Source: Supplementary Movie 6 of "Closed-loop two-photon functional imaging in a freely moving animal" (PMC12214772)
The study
The authors build a two-photon microscope that tracks one reference neuron or cell cluster in real time, and image the surrounding nervous tissue in unrestrained Drosophila larvae.

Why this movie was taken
To record Even-skipped+ lateral (EL) interneurons, thought to be proprioceptive, in the ventral nerve cord of a freely crawling second-instar larva. EL neurons express jGCaMP8m (green channel, brighter when calcium rises) and mCherry (red channel, calcium-insensitive reference). Left: infrared view of the larva with stage motion added back; pink dots mark the tracked path; the white square is a laser artefact; scale bar 1 mm. Right: XY projections with side projections, GCaMP8m above and mCherry below, in false colour (photon rate, 0-2 and 0-7 MHz); scale bar 50 µm. Images are corrected for motion, deformation and intensity using mCherry. Dashed boxes appear to mark the central processes; EL cell bodies on one side were tracked. Clock runs from about 1675 to 1929 s; volumes were reconstructed about every 94 ms.

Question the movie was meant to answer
Does the calcium signal in the EL central processes change while the larva crawls, and if so, where and when relative to its movements?

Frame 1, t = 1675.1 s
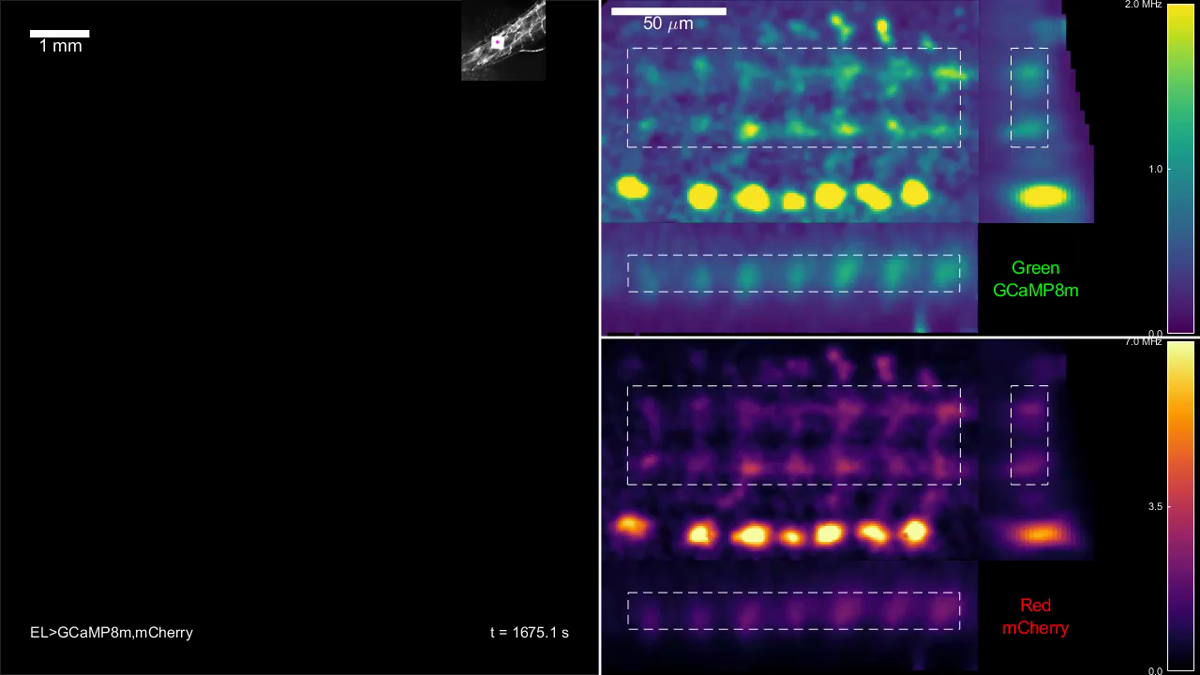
The EL interneurons form a repeated set in the larval ventral nerve cord: each segment has a lateral cluster of cell bodies on either side, sending processes into the central neuropil, where synapses are made. In other work, late-born ELs receive proprioceptive input, directly and through Jaam interneurons, and help keep crawling left-right symmetrical, while early-born ELs receive vibration (chordotonal) input and promote escape rolling (PMC8856706). A driver that labels the whole population would mix the two. Crawling is a wave of contraction passing from segment to segment, so if ELs report or adjust body-wall movement, calcium should rise in their processes segment by segment, in time with each wave. The movie tests this in an unrestrained animal, with mCherry controlling for motion and expression.

Here seven EL cell-body clusters lie in a row along one side, and their processes form two longitudinal tracts joined by faint cross-links, as expected because EL axons cross the midline. Calcium signal in these processes is modest and patchy, with no single segment clearly dominating. Many of its brighter spots match bright mCherry, so they partly reflect more process or expression rather than activity. The cell bodies exceed the GCaMP display range and are also strong in mCherry, so their brightness does not show firing. One frame cannot show whether the larva is crawling; it serves as a starting reference, not a proven resting state.

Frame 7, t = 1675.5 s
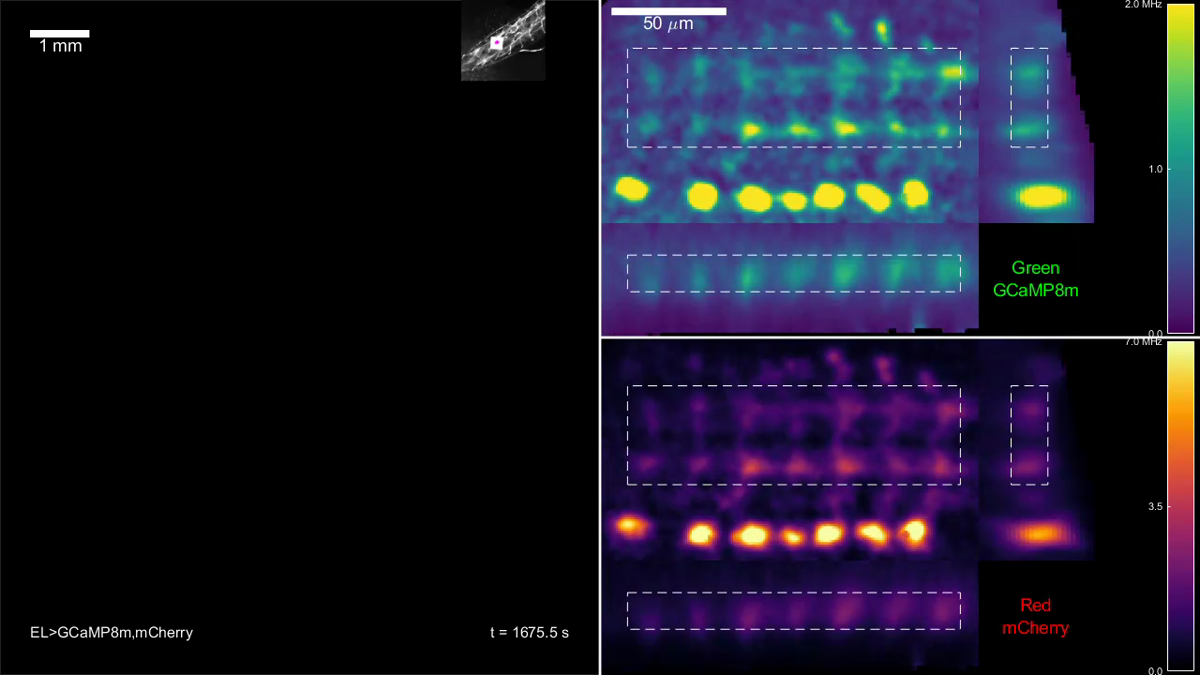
The EL processes show no clear wave of calcium over these 0.4 s, and the larva has not visibly advanced: the tracked point is still in nearly the same place. GCaMP signal is slightly higher in a few middle segments of the tract nearer the tracked cell bodies, but mCherry also brightens slightly at the same sites. Since mCherry does not sense calcium, much of this difference probably comes from residual motion, focus or photon noise. A small calcium rise is possible but not established, and the opposite tract shows no consistent matching increase.

The interval is informative because jGCaMP8m can rise within tens of milliseconds, and about four volumes fit into it. A strong segmental burst that was sustained or still decaying should therefore stand out from mCherry. Its absence suggests that the ELs are not strongly driven at this moment, as expected if little movement-related input is reaching them, though a brief or weak response could be missed.

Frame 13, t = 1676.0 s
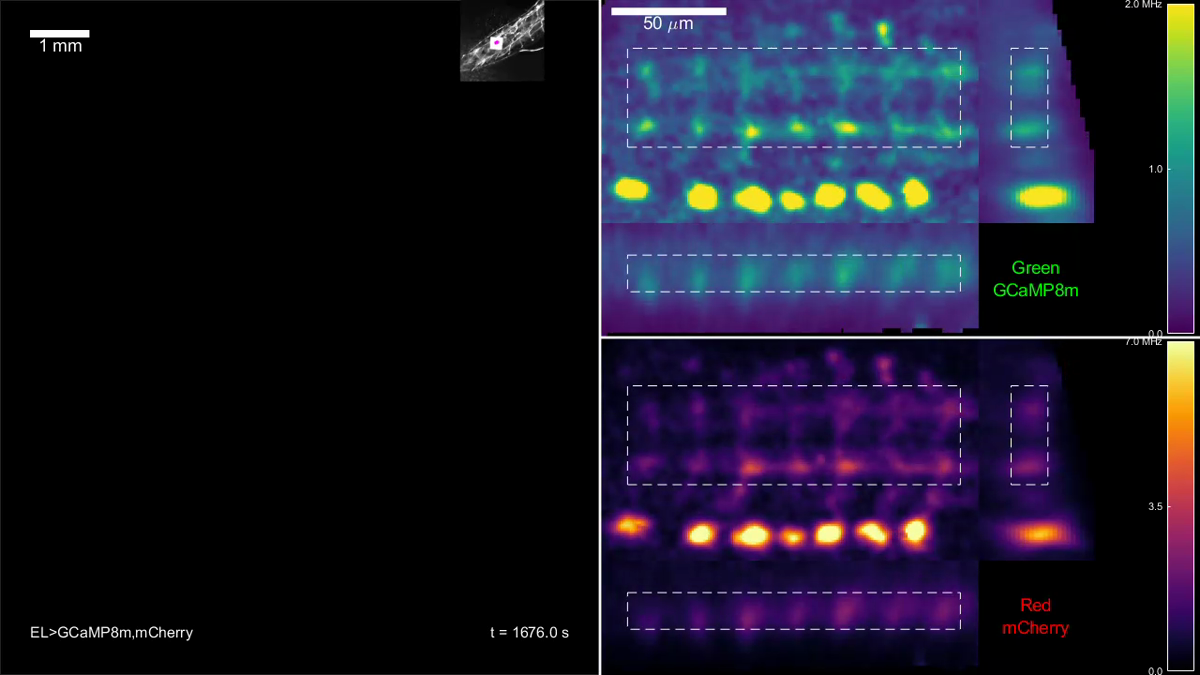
The EL population is probably starting a new round of activity at one end of the row. GCaMP in the first segment is now about a third higher than at 1675.1 s in the tract nearer the tracked cell bodies, with a smaller rise in the opposite tract relative to its mCherry, while mCherry does not rise at either site. The second segment of the near tract is only slightly up, and the middle segments have not changed in any consistent way. The opposite tract loses the bright spot it had at the far end of the row, where mCherry also falls a little, so that part may not be calcium.

Because the rise is in one end segment and in both tracts, local recruitment explains it better than a change in focus, which should alter mCherry too. It is still a single step, less than twice the usual fluctuation at this site, so neither a wave nor its direction is established. The larva has hardly advanced, about 0.02 mm since the start, so any movement driving this input must lie behind the imaged part of the body or not yet have displaced the cord.

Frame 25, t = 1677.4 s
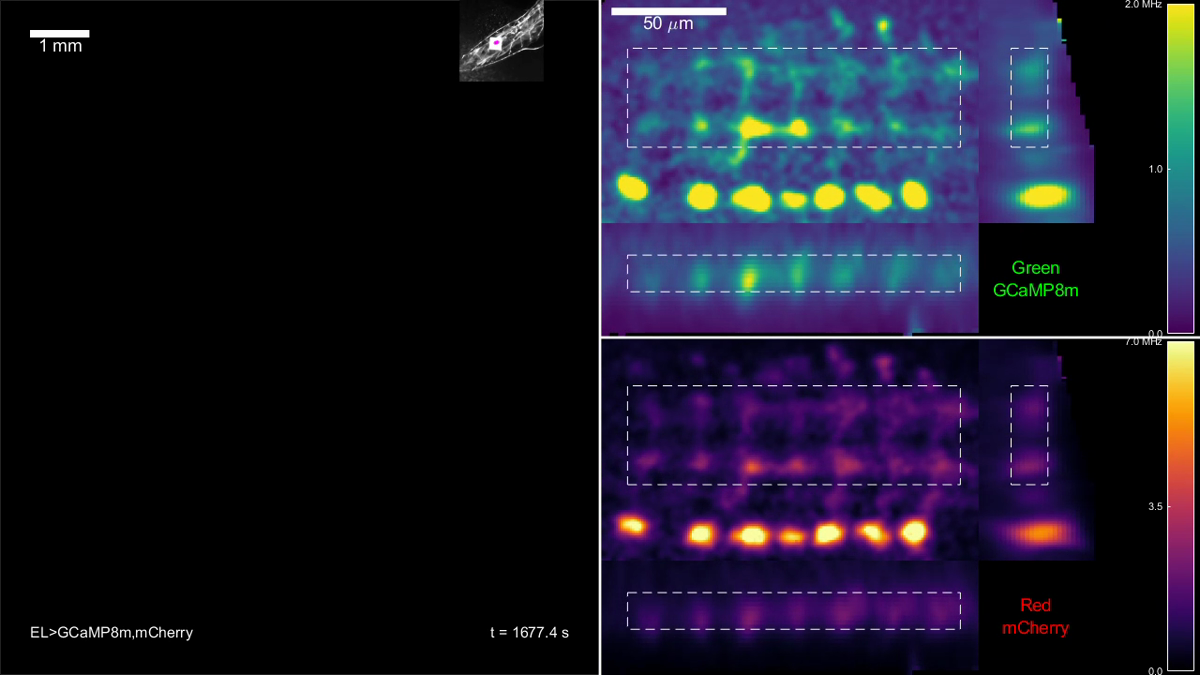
A wave of calcium is now passing through the EL population segment by segment. In the tract nearer the tracked cell bodies, the second segment brightens by 1676.5 s as the end one dims. The third rises strongly by 1676.9 s, and the fourth joins it by 1677.4 s while the second fades. mCherry shows no matching rise, so this is calcium rather than motion. The opposite tract brightens at the second and then the third segment in step. That alone does not prove drive on both sides: EL axons cross the midline (PMC8856706), so each tract probably mixes dendrites of one side with axons from the other. The third segment's cross-link and the process toward its cell bodies also light up, so calcium rises beyond the tract itself.

The front takes about 0.4-0.5 s per segment, slow for brisk crawling. Successive segments are probably recruited by a motor wave, through sensory feedback or central input, but the body's tracked position has advanced only about 0.04 mm since the start and the cord's head end is unmarked, so neither a stride nor its direction is established. The end-segment rise at 1676.0 s was this wave's onset.

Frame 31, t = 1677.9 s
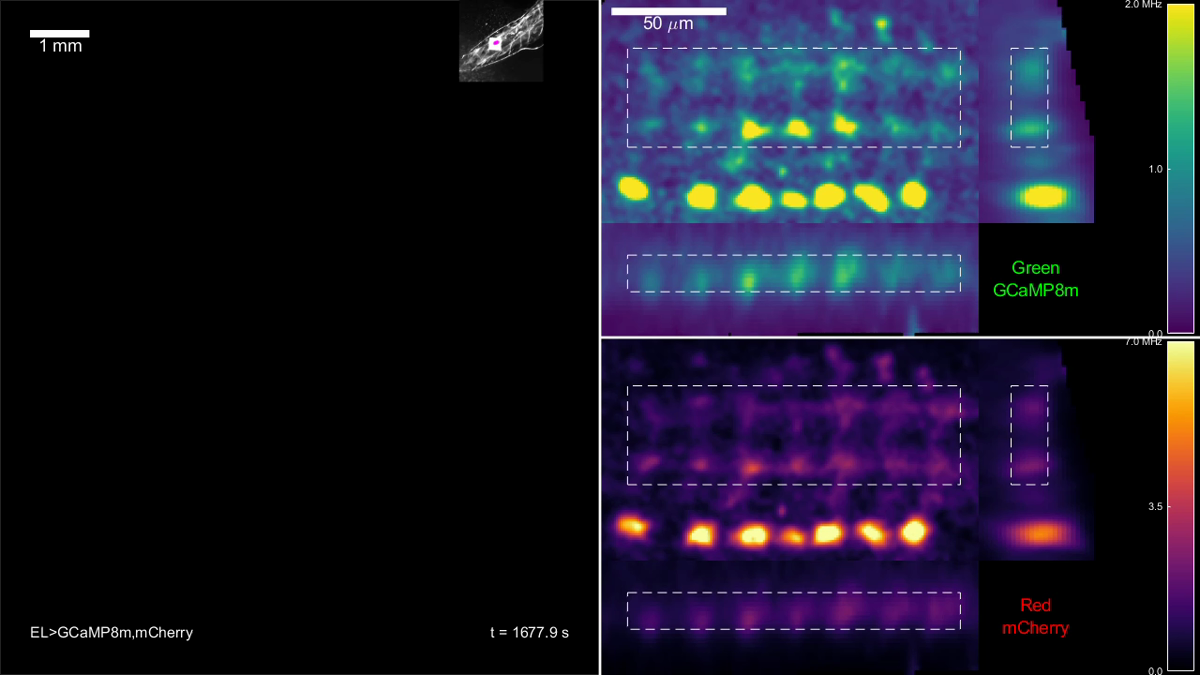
The calcium wave has moved on by one more segment: the fifth EL segment is now strongly active in the tract nearer the tracked cell bodies, the fourth stays high, and the third starts to decline, its lit cross-link and process toward the cell bodies fading. mCherry stays nearly steady at these sites, so the handover reflects calcium. The fifth segment also begins to brighten in the opposite tract, so both tracts carry the wave, though crossing axons mean this need not be separate drive from each side.

The pace of about 0.4-0.5 s per segment over several steps strengthens the case for orderly recruitment along the cord. Three neighbouring segments are active together, so each stays elevated longer than the front takes to pass. jGCaMP8m decays quickly, with a half-decay near 0.14 s in other fly neurons (PMC10060165), so this probably reflects sustained firing or slow calcium clearance after a strong burst, rather than one brief spike. The tracked point has still barely moved; the wave may accompany contractions that have not yet displaced it, or central activity without a full stride.

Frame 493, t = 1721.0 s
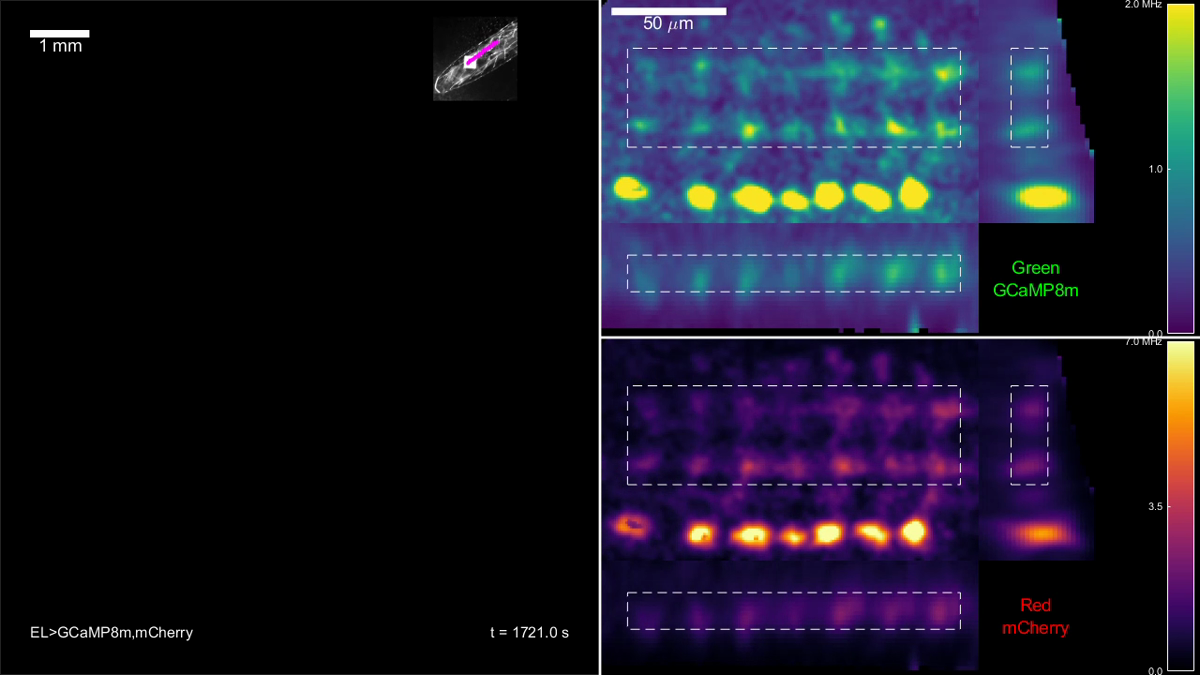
The EL population has run five more waves since 1677.9 s, each sweeping the row in the same order, while the larva crawled slowly: the nerve cord shifted about 0.5 mm toward the tapered body end, which is the head. When one wave follows directly on another they are about 6 s apart, and each takes roughly 2 s from the third segment to the seventh. Recruitment is thus rhythmic and tied to slow forward crawling.

Twice the rhythm stalled for about 9.5 s, and both times, near 1681.7 and 1697 s, the larva pulled its head in and the cord slid back about 0.05 mm. A third withdrawal is starting now. The larva has held its position from 1718.2 to 1720.5 s without a comparable wave, and at 1721.0 s the head end rounds up and the cord slips back.

During the earlier two withdrawals calcium rose almost together at both ends of the row, in segments one to three and six to seven, by more than mCherry did, instead of travelling. Now the sixth and seventh segments brighten again, though mCherry rises in the opposite tract too, so part of this is the cord deforming. ELs may be reporting head retraction, which body-wall proprioceptors encode in other work (PMC6624193).

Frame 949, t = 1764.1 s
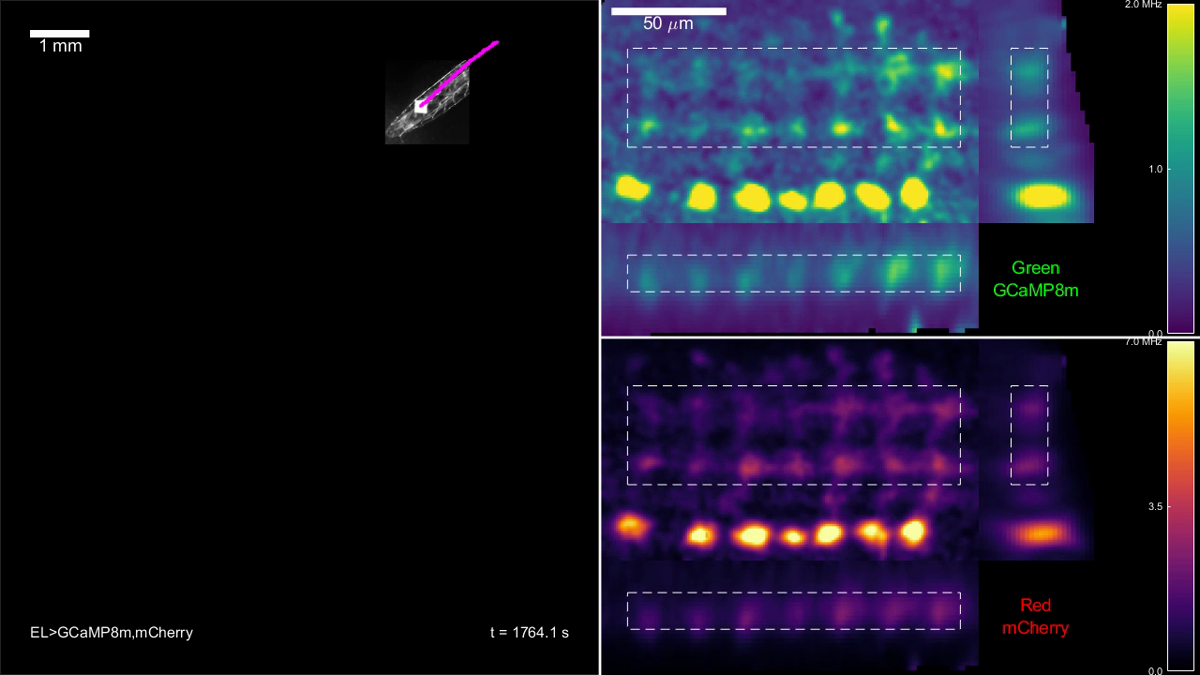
The EL population keeps sending calcium waves in the same order, and the rhythm has quickened. Nine waves passed since 1721 s, 3.3 to 6.4 s apart, after the larva re-extended its head and resumed crawling. In the latest one, in the tract nearer the tracked cell bodies, the second segment peaks around 1761.8 s, the third by 1762.2 s, the fifth by 1763.2 s, and the sixth and seventh light up by 1763.6 s while the earlier ones fade. The run from third to seventh segment takes about 1.5 s, against about 2.1 s at 1677 s, so the wave itself has sped up. The opposite tract follows in step, and mCherry stays nearly flat, so the sequence is calcium.

The tracked cord has advanced about 1.1 mm since 1721 s along the same heading, about 0.12 mm per wave. In this cycle it creeps forward about 0.1 mm, mostly as the wave reaches segments five to seven, linking wave and stride. Forward waves in other work run tail to head, so the first and second segments are probably posterior. Proprioceptive feedback or central input could drive this.

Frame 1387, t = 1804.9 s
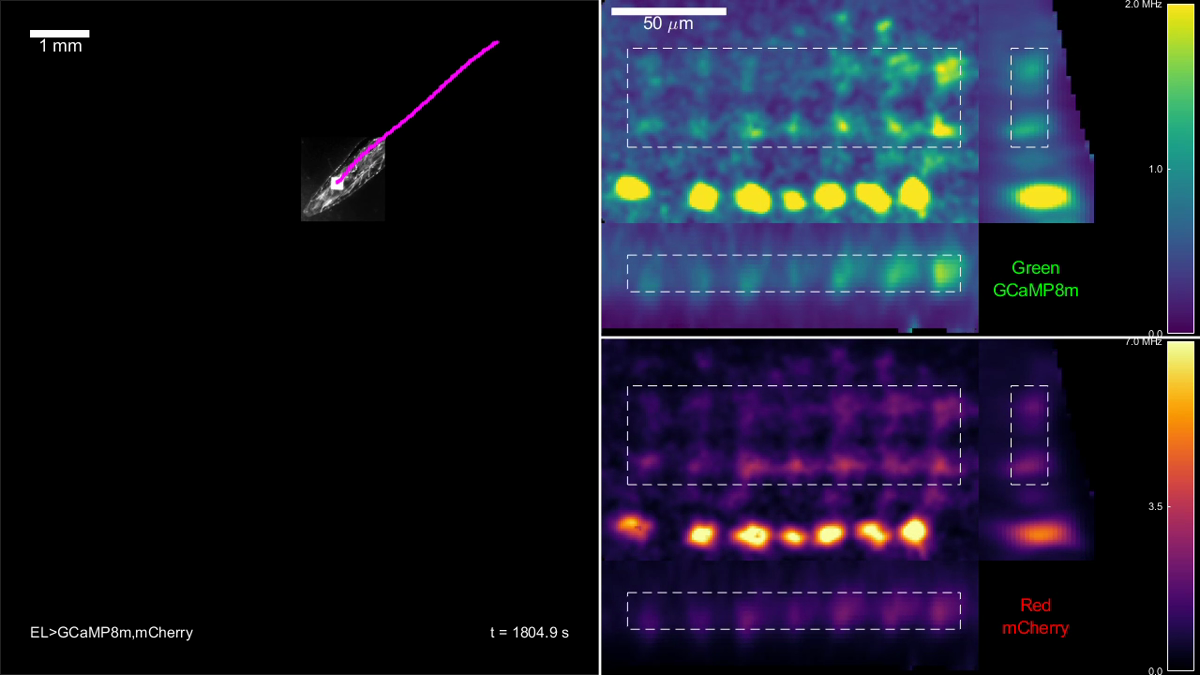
The EL population is still carrying the same repeating calcium wave, and more often: twelve waves passed in the last 41 s, typically about 3 s apart. In this cycle, the third segment peaks near 1803.5 s, the fifth by 1804.4 s in both tracts, and the seventh by 1804.9 s as earlier ones fade. mCherry stays nearly flat, so calcium accounts for the sequence. The order is unchanged, with no obvious fatigue or habituation.

The larva has advanced about 1.9 mm on a gently curving path, against 1.1 mm in the preceding 43 s. Waves come more often and each is accompanied by more progress, about 0.16 mm rather than 0.12 mm. Their run from third to seventh segment also shortens slightly, to about 1.4 s. Higher stride rate and longer strides therefore both contribute to the gain.

Within the cycle, the cord moves forward while late-segment calcium fades, barely moves while segments three and four are active, then moves again as activity reaches the far end. That strengthens the link to stride phase and suits an anteriorly placed cord carried forward late in a forward wave. It cannot separate proprioceptive feedback from central motor drive.

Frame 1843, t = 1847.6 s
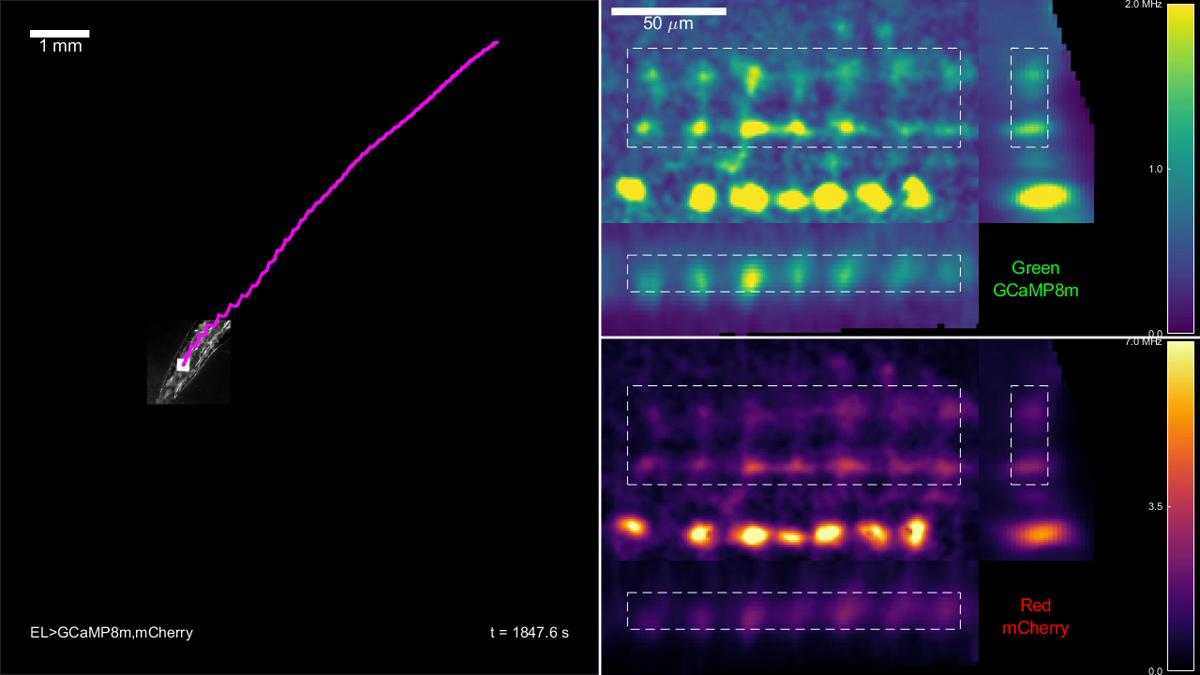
The ELs are still running the same segmental cycle nearly three minutes into the recording, after their fastest spell so far. Eighteen waves passed since 1804.9 s, and between about 1820 and 1842 s they came roughly every 2 s, the third-to-seventh run shortening to about 1.2 s. The rhythm has now slowed again. The fifth segment is active at 1844.7 s and the seventh at 1845.7 s, then activity ebbs and restarts in the posterior segments, reaching a strong third-segment peak in both tracts by 1847.6 s, 3.6 s after the previous one. The process toward that segment's cell bodies lights up again, as at 1677.4 s, while mCherry changes little.

The larva has advanced about 4 mm, roughly double the preceding interval, through both more waves and longer strides, about 0.22 mm per wave. In the present slow cycle the cord moves only about 0.15 mm in 2.9 s, mainly after the seventh segment peaks.

The path has also become scalloped: the cord swings sideways once per stride, about twice as widely as before. Uneven left-right contraction, body rolling or the cord shifting inside the body could cause this. Both EL tracts keep similar average signal, so the swing does not reflect an obvious one-sided loss of EL activity.

